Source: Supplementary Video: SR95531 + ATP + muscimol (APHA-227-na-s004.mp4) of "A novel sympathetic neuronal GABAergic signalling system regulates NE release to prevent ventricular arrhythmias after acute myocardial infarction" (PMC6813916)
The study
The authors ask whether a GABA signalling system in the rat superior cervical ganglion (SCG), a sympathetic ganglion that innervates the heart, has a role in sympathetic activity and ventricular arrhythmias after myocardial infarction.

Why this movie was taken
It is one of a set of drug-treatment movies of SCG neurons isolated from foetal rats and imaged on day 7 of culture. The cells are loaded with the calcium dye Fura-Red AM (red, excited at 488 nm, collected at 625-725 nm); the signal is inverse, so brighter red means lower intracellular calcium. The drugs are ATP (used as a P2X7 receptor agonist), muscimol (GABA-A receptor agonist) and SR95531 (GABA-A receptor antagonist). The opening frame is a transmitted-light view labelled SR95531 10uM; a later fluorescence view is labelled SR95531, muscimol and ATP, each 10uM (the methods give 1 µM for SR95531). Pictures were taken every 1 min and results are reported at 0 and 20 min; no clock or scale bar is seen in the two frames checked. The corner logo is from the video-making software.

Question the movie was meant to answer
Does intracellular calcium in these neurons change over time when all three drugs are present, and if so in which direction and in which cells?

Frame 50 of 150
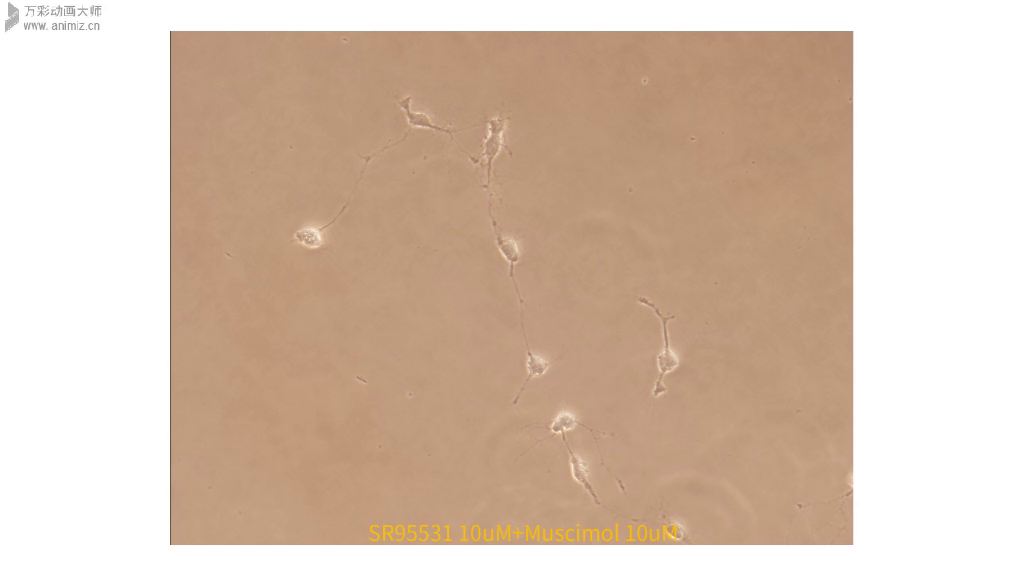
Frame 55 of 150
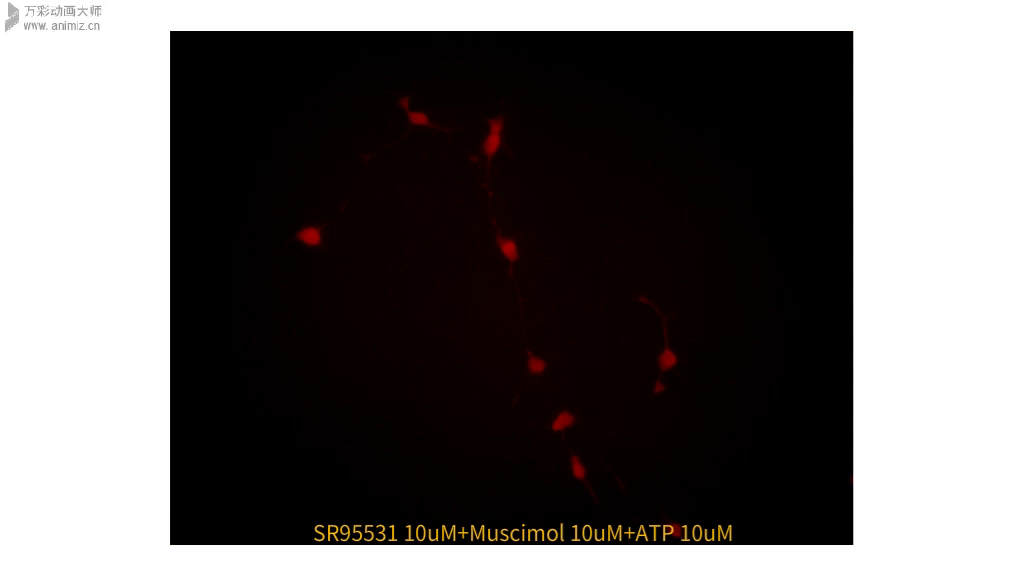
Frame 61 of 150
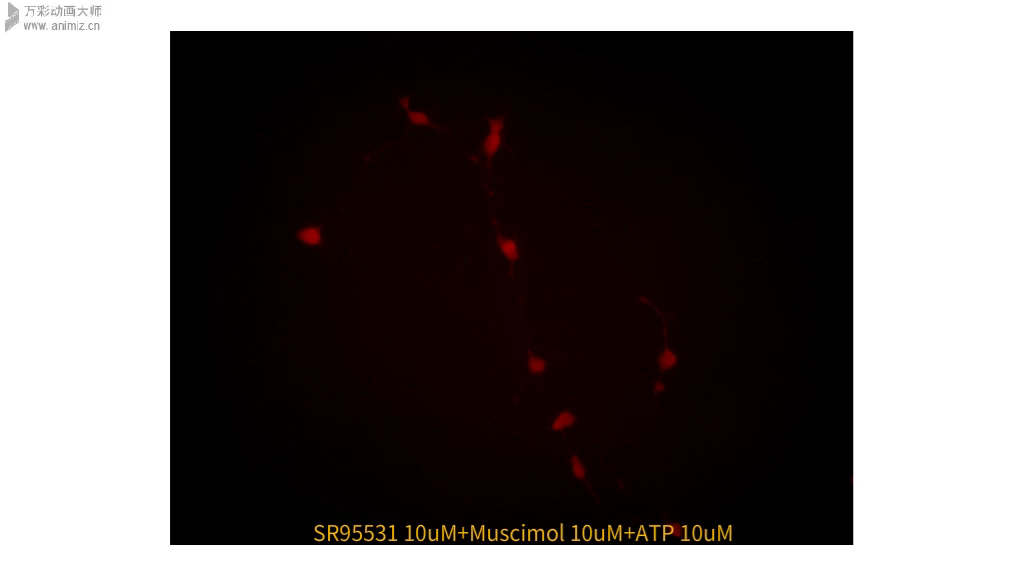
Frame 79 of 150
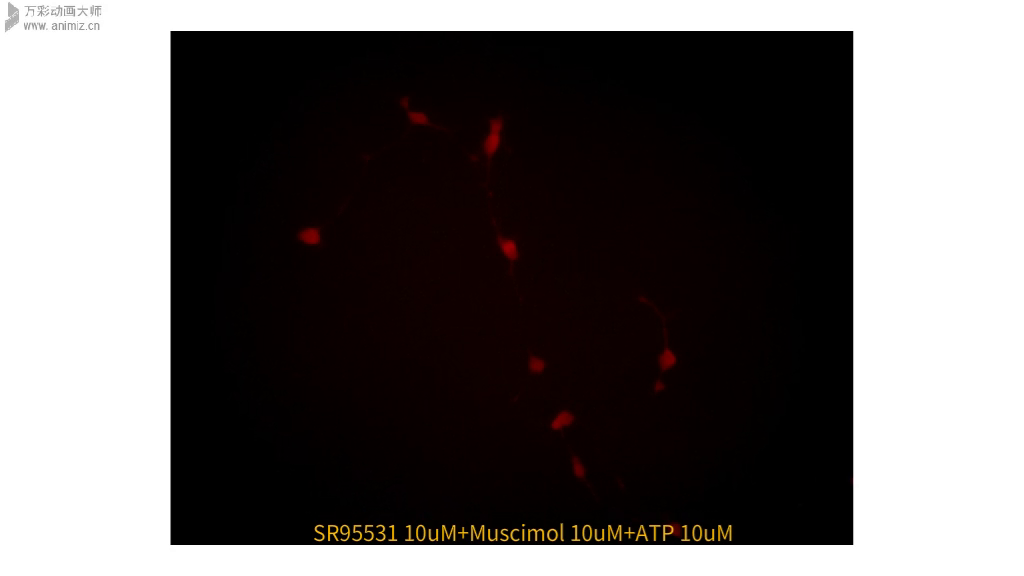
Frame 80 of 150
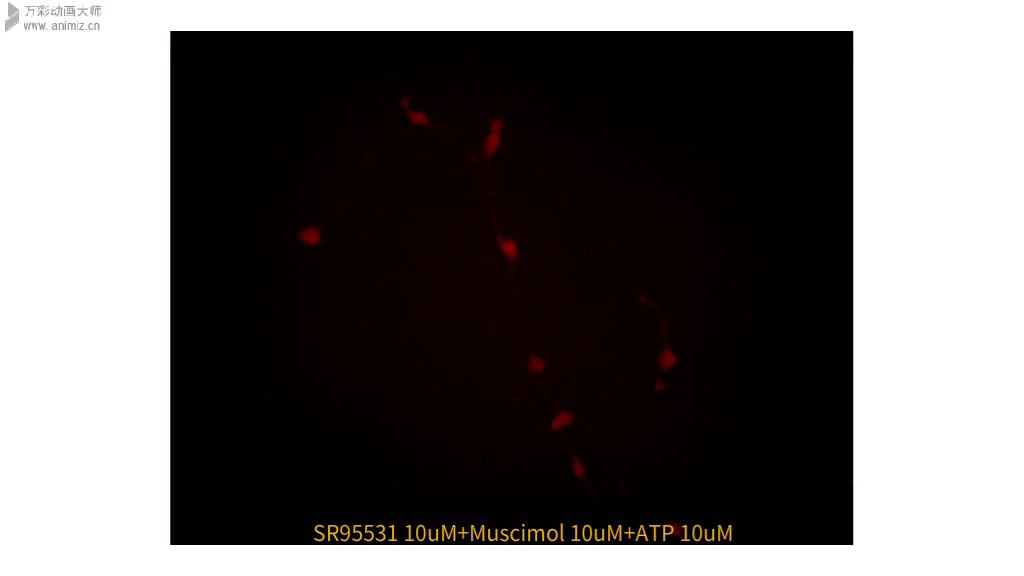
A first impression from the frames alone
Large, lasting loss of Fura-Red after ATP despite SR95531 and muscimol. Seen: cell bodies hold about 89% of their starting Fura-Red at the end of the muscimol step, about 64% by frame 79 and about 44% by 97, then level off. The loss is faster than the earlier drift. Known: Fura-Red at this excitation dims as calcium rises. Inference: ATP drives a sustained calcium rise that GABA-A receptors do not suppress when SR95531 is present. One wavelength and no vehicle run leave dye loss or light-driven bleaching possible.

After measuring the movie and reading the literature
Dye fading begins before ATP is added
All eight measured neurons lose more than half of their calcium-dye signal, but all eight were already fading before ATP was added and most do not clearly fade faster afterwards, so this one movie cannot tell whether ATP raised calcium.

The deciding test cannot be run: there is no vehicle movie and no second wavelength. What follows concerns eight cells in one field.

The dimming is real. All 8 cells lose signal; the median is 86% at the end of the muscimol step, 60% at frames 77-79, 45% at 95-97 and about 41% from frame 98, where it stays flat. The last darkening, at frame 134, is a change in picture background, not in the cells.

The timing does not single out ATP. All 8 cells were already fading late in the muscimol step. A freely fitted ramp starts at frame 32, before ATP at about 51, and 7 of 8 cells break before frame 49. Against that late muscimol slope, the linear fade after ATP is steeper in only 2 of 8 cells to frame 79 and 3 of 8 to frame 97, and none of 8 falls by more than 15% across the ATP change. The same measure finds such falls in 10 of 10 cells with ATP alone and 20 of 25 with muscimol and ATP.

Several measurements go the other way. In proportional terms, the fade after ATP is faster than in the SR95531 step in 7 of 8 cells, and faster than across the whole muscimol step in 6 of 8. Exponential extension of the late muscimol fade leaves about 10 points of extra loss at frames 98-100, in 7 of 8 cells, though in only 4 of 8 at 113-116. A line through the whole pre-ATP record leaves 30 points. The plateau also argues against steady bleaching. So an ATP part is not excluded.

The abrupt falls in the other movies are not proven calcium signals: in the ATP movie 10 of 10 cells later brighten together in one picture, as refocusing could do.

I think it slightly more likely than not (0.55) that most of the fall continues a process begun before ATP, such as bleaching, dye leak or focus change. Which one is untested. The paper's reading, a calcium rise freed by SR95531, stays possible (about 0.25). Two-excitation ratios, which correct for loading, focus and bleaching (PMC4383592), would decide.

The source paper already reports this fall and shows this field in Figure 1B. It plots about 35% for the group; this field loses 45, 49 or 57% by about picture 20, depending on the chosen zero. What is left as new is a caution: in this field the fade precedes ATP.

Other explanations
1) Paper's reading, ATP raises calcium because SR95531 removes muscimol's block (about 0.25 as main cause). FOR: loss from the end of muscimol to about picture 20 is 49% here against about 31% in muscimol + ATP; faster log rate than the SR95531 step in 7 of 8; plateau. AGAINST: 8 of 8 fading before ATP, 0 of 8 with an abrupt fall. Untested: vehicle, ATP receptor blocker.
2) Slow calcium rise that began in the muscimol step (about 0.08). FOR: fade steepens within that step. AGAINST: signal rose in 7 of 8 cells across the muscimol change; SR95531 present.
3) Focus, lamp or exposure as the main cause (about 0.12). FOR: half-maximum area falls to 0.76 by frame 98; in the ATP movie 10 of 10 cells brighten by over 10% together at frame 40, so large non-drug jumps are plausible. AGAINST: pedestal shifts at 110 and 134 leave cells unchanged; no obvious blur in brightened crops.

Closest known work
Nearest: PMC6813916 (opened), the same movie and same fall, reported as a calcium rise; what is left as new is only that this field fades before ATP in 8 of 8 cells. PMC4383592 (opened): ratios of two Fura Red excitations correct for loading, focus and bleaching; T cells in flow, the control missing here. PMC5072694 (opened): Fura Red intensity depends on factors besides calcium; solutions under pressure. PMC4823314 (opened): GABA inhibits transmission in adult rat SCG; no ATP calcium imaging. PMC3904413 (not opened, abstract opening only): ATP potentiates GABA-A receptors in hippocampal neurons.

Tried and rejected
First segmentation included caption pixels as a 'cell', replaced in checks. Registration failed at frame 134 (false zero); remeasured unregistered. Background as lamp monitor rejected: it shifts at 110 and 134 without the cells. Autocorrelation for a strict 3-frame hold was inconclusive. My first claim that the fade simply does not speed up was narrowed after a check: it holds in linear terms against late muscimol (steeper in 2-3 of 8) but not in log terms against the SR95531 step (steeper in 7 of 8). Searches found no other SCG ATP/GABA-A calcium imaging.

